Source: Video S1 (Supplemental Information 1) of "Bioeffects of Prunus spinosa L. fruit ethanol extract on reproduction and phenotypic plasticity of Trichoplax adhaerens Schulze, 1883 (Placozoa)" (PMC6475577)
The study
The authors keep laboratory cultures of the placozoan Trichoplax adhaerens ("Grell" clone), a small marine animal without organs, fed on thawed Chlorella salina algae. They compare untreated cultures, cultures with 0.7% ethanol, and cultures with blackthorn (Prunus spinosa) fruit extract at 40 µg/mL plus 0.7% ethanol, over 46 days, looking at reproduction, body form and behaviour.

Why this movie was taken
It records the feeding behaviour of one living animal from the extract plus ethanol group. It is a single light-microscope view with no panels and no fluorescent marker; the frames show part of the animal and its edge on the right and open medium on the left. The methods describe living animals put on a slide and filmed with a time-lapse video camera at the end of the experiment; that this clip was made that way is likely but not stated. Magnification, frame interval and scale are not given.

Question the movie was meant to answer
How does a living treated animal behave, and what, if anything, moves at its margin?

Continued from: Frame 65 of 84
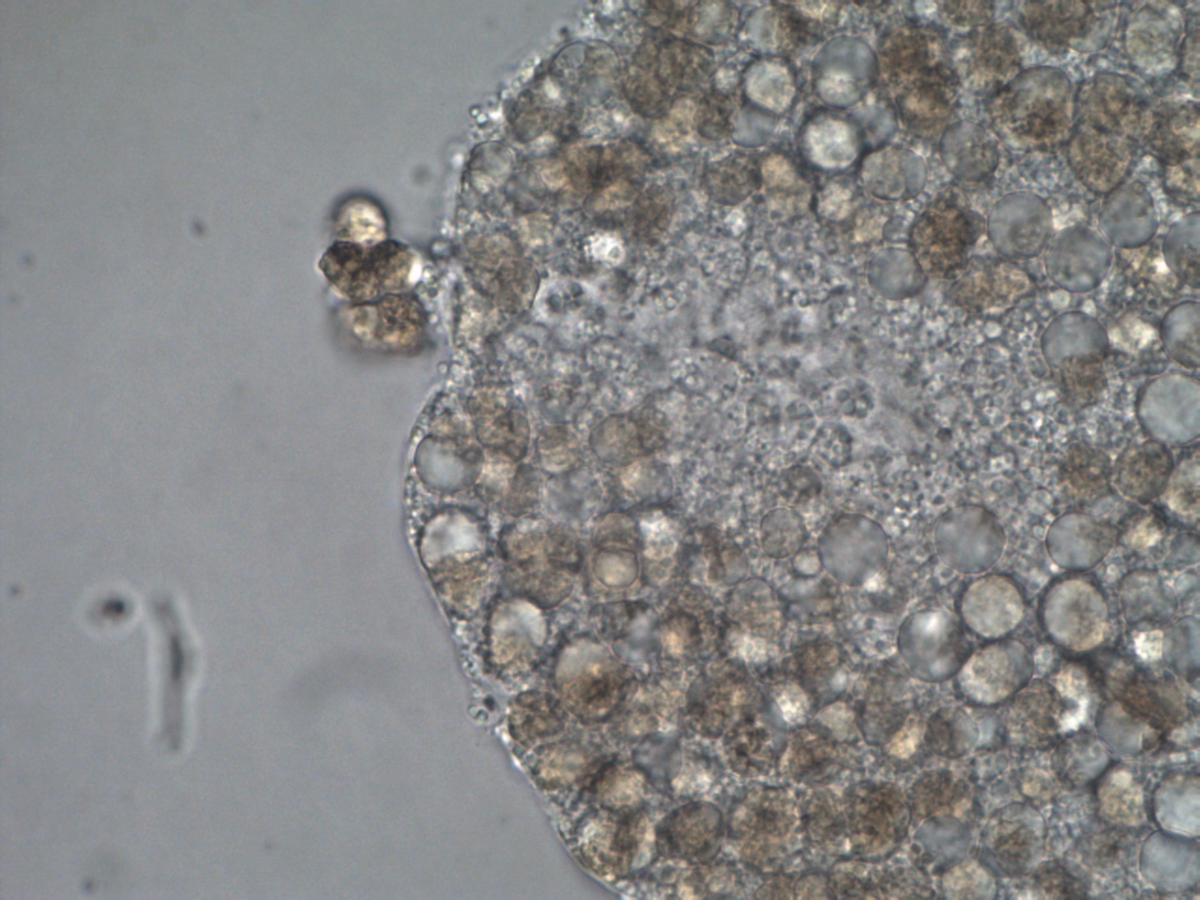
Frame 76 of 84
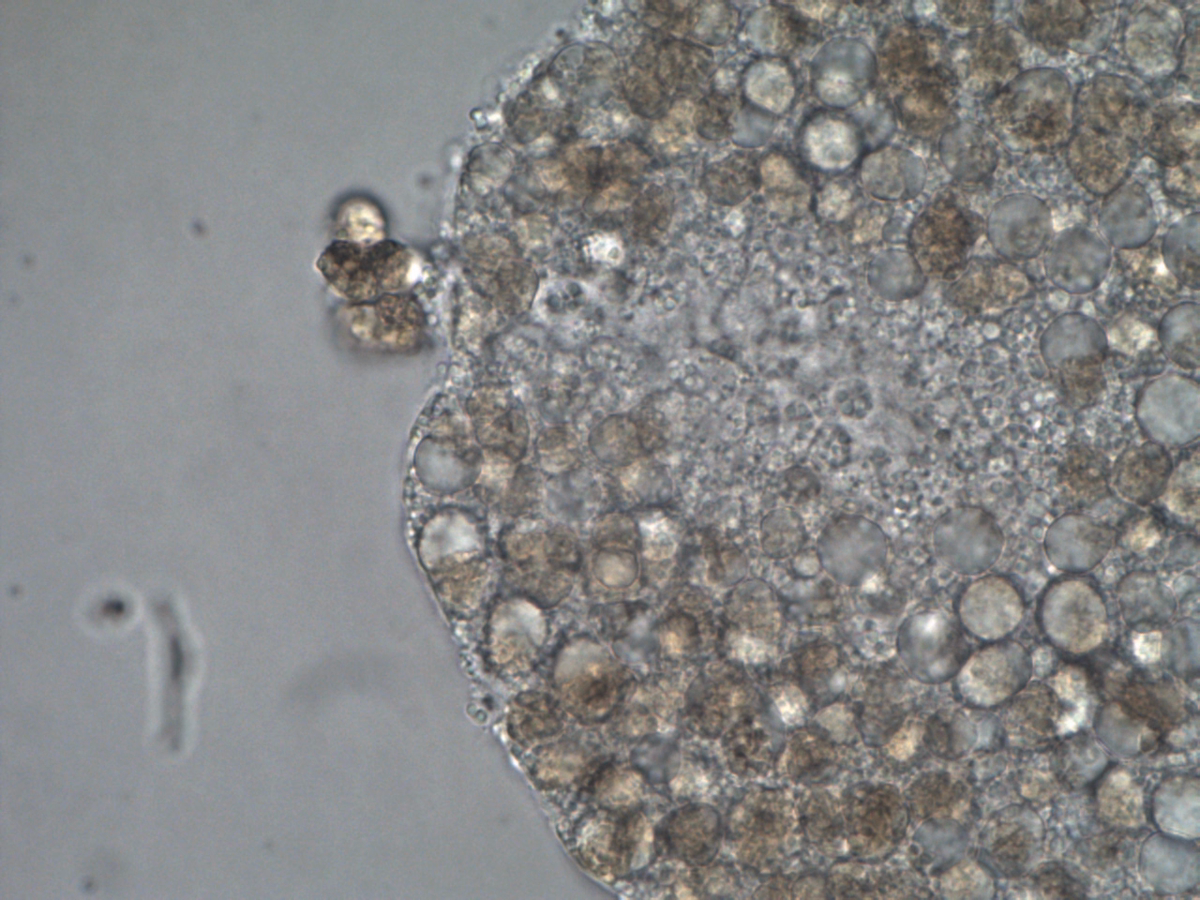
The animal did not visibly glide, contract, feed or shed material over this interval. Its rim stays unbroken, the clump remains attached, and even the crowded clear spheres beside the pale centre keep their sizes and contacts. With focus steadier than before, the tissue can be seen to creep by no more than about 3% of a large sphere's diameter, so the interior is close to rest: any secretion or digestion under way moves no inclusions enough to be seen. In published feeding pauses the cells near the rim stay still while more central cells churn (PMC4558020), so stillness in this marginal view does not exclude a feeding pause.

Very small bodies at the margin do differ. The dark bead above the clump swings back toward the rim and the clump, most of it in one abrupt step of nearly its own width, and fades and sharpens along the way. It is thus mobile but stays tethered near the rim rather than leaving with a flow. On the lower rim both paired beads gradually come to look like clear-centred rings, as a small focal change would make them. The hair-thin processes cannot be followed here, so ciliary beating remains unproven.

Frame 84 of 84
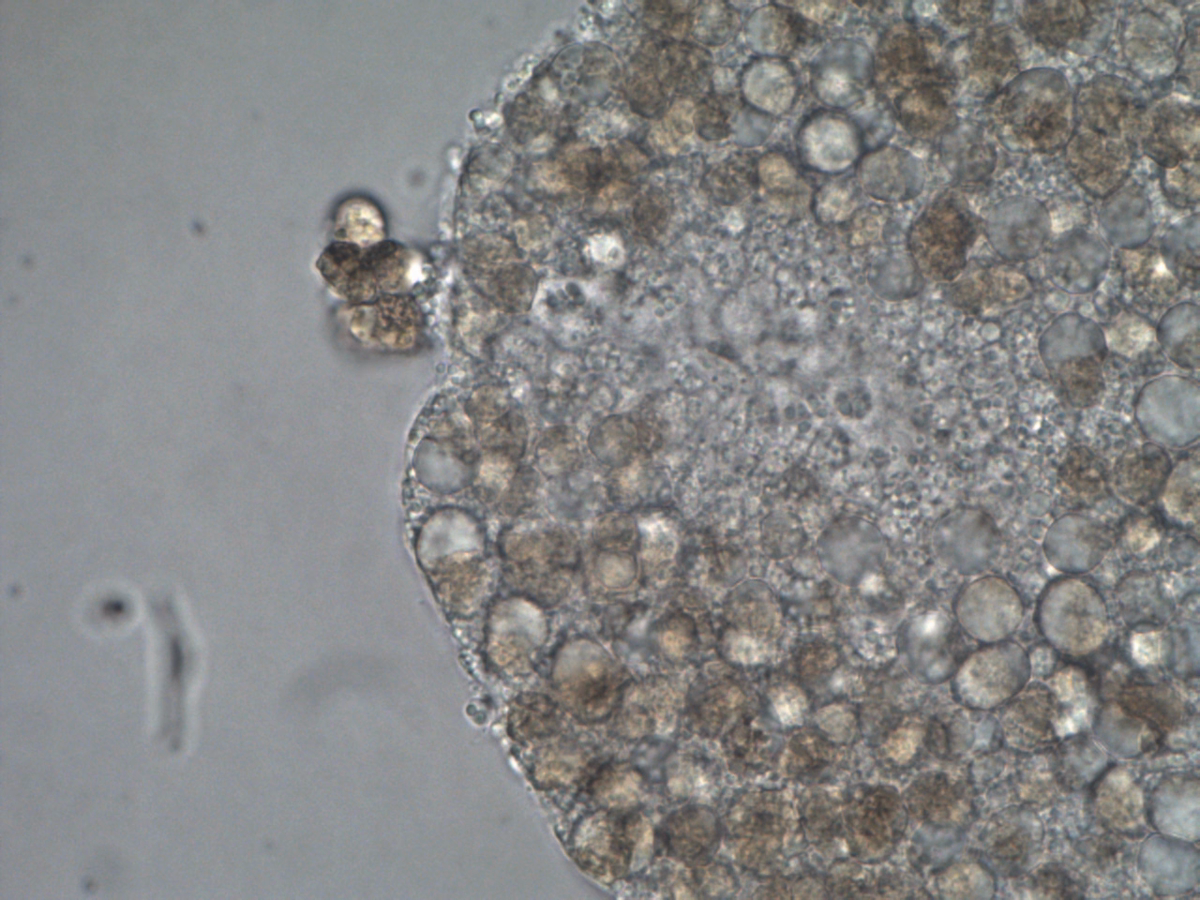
The animal ends the clip as it began, parked, with its margin unbroken and the clump still attached; no gliding, contraction, uptake or release is visible here. Inside, several clear spheres bordering the pale centre gradually lose their outlines while a neighbouring group stays crisp, and none shifts or shrinks. This is focal drift rather than emptying, back toward a plane seen earlier: the paired beads on the lower rim darken again with it. The uneven blurring again places the spheres at different depths.

At the rim, the dark bead above the clump sharpens briefly, then blurs and moves outward by nearly its own width, ending close to where it first came into focus. Such wandering and return fits a tethered particle nudged by cilia or local flow.

Over the whole clip the tissue did creep very slowly outward: the inner parts by up to about a sixth of a large sphere's diameter and the rim by about half of that, while debris in the open medium stayed put. The clump shifted outward with the rim, as an adhering body would. This is far short of gliding and could be active or passive.

Overall, this treated animal keeps a coherent tissue sheet and probably some ciliary activity at its margin, but the clip does not demonstrate feeding. Its stillness could be a feeding pause, confinement under glass or a treatment effect, and without a control these cannot be separated.

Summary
Trichoplax is a flat animal without a gut or muscles. From other work, cilia carry it over algae, they stop while it feeds, and its lower epithelium digests the algae outside the body (PMC4558020). Over the 84 frames (interval unknown), this part of the treated animal stayed parked. Its rim remained unbroken and the adhering clump was neither taken in nor released. The tissue crept steadily outward, by up to about a sixth of a large sphere's diameter inside and half of that at the rim, while debris in the medium stayed put. This is too little to call gliding, and it could be active or passive.

Between frames 1 and 46 a changing focal plane revealed crowded clear spheres and brown granular bodies around a paler, fine-grained region. From then to frame 84 these kept their neighbours and sizes, so storage or digestive bodies showed no visible filling, merging or emptying. Clear activity was confined to the rim: a few hair-thin processes came and went while others held their angle (frames 1–15, 36–42), and a dark bead wandered by about its own width and returned (frames 46–84). Fine grains in part of the pale region also fluctuated slightly. Some ciliary movement is probable.

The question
The movie answers this partly. The animal rests with a coherent margin throughout (frames 1, 43, 84). Two things change at the margin while focus is steady. A hair-thin process is visible for about eight frames early on (frames 3–10) and then gone, and another fades near the clump, as cilia swinging out of the plane would. The tethered bead moves along the rim by frame 62, jumps back between frames 72 and 73, and drifts outward again by frame 84. Most processes, however, hold nearly the same angle while visible, so vigorous beating is not shown, and no rate can be given. Although the clip was recorded as feeding behaviour, I see no algal lysis or uptake. Feeding beneath the body could go unseen: in published feeding pauses cells near the rim stay still and only more central cells churn (PMC4558020). Rest could reflect a feeding pause, confinement under glass or the treatment. Without a control, and with ethanol combined with extract, no extract effect can be inferred.

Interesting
1. Several rounded bodies, notably at the rim, appear half clear and half brown. The rim bodies keep this division through many focal planes (frames 1–84), which favours single compartments; deeper pairs may be stacked. They could be digestive compartments separating lipid or fluid from algal residue, or a fiber cell's clear vacuole pressed against a phagosome, both of which these cells carry (PMC8639732). Confidence is low to moderate. Confocal z-stacks with a lipid dye and chlorophyll autofluorescence would decide.

2. The clump's spheres resemble the brown bodies inside and carry small beads (frames 1, 43, 84). They may be shed cells or expelled inclusions, perhaps a sign of stress, but algae or debris remain possible. Confidence is low, since no release was seen. Test with membrane, nuclear and viability dyes, chlorophyll autofluorescence, and shedding counts in all three culture groups.

3. The pale region has few large spheres and contains bodies filled with dark granules (frames 43–84). This may mean regional specialisation, with secretory or other granular cells exposed, or local thinning. Part of it fluctuates more than its surroundings at steady focus (frames 47–75), perhaps jostled granules or cilia just outside the plane. Confidence is moderate for the unevenness, low for cell type and for the cause of the fluctuation. Test by whole-animal mapping, antibodies against secretory peptides, electron microscopy and high-speed imaging.

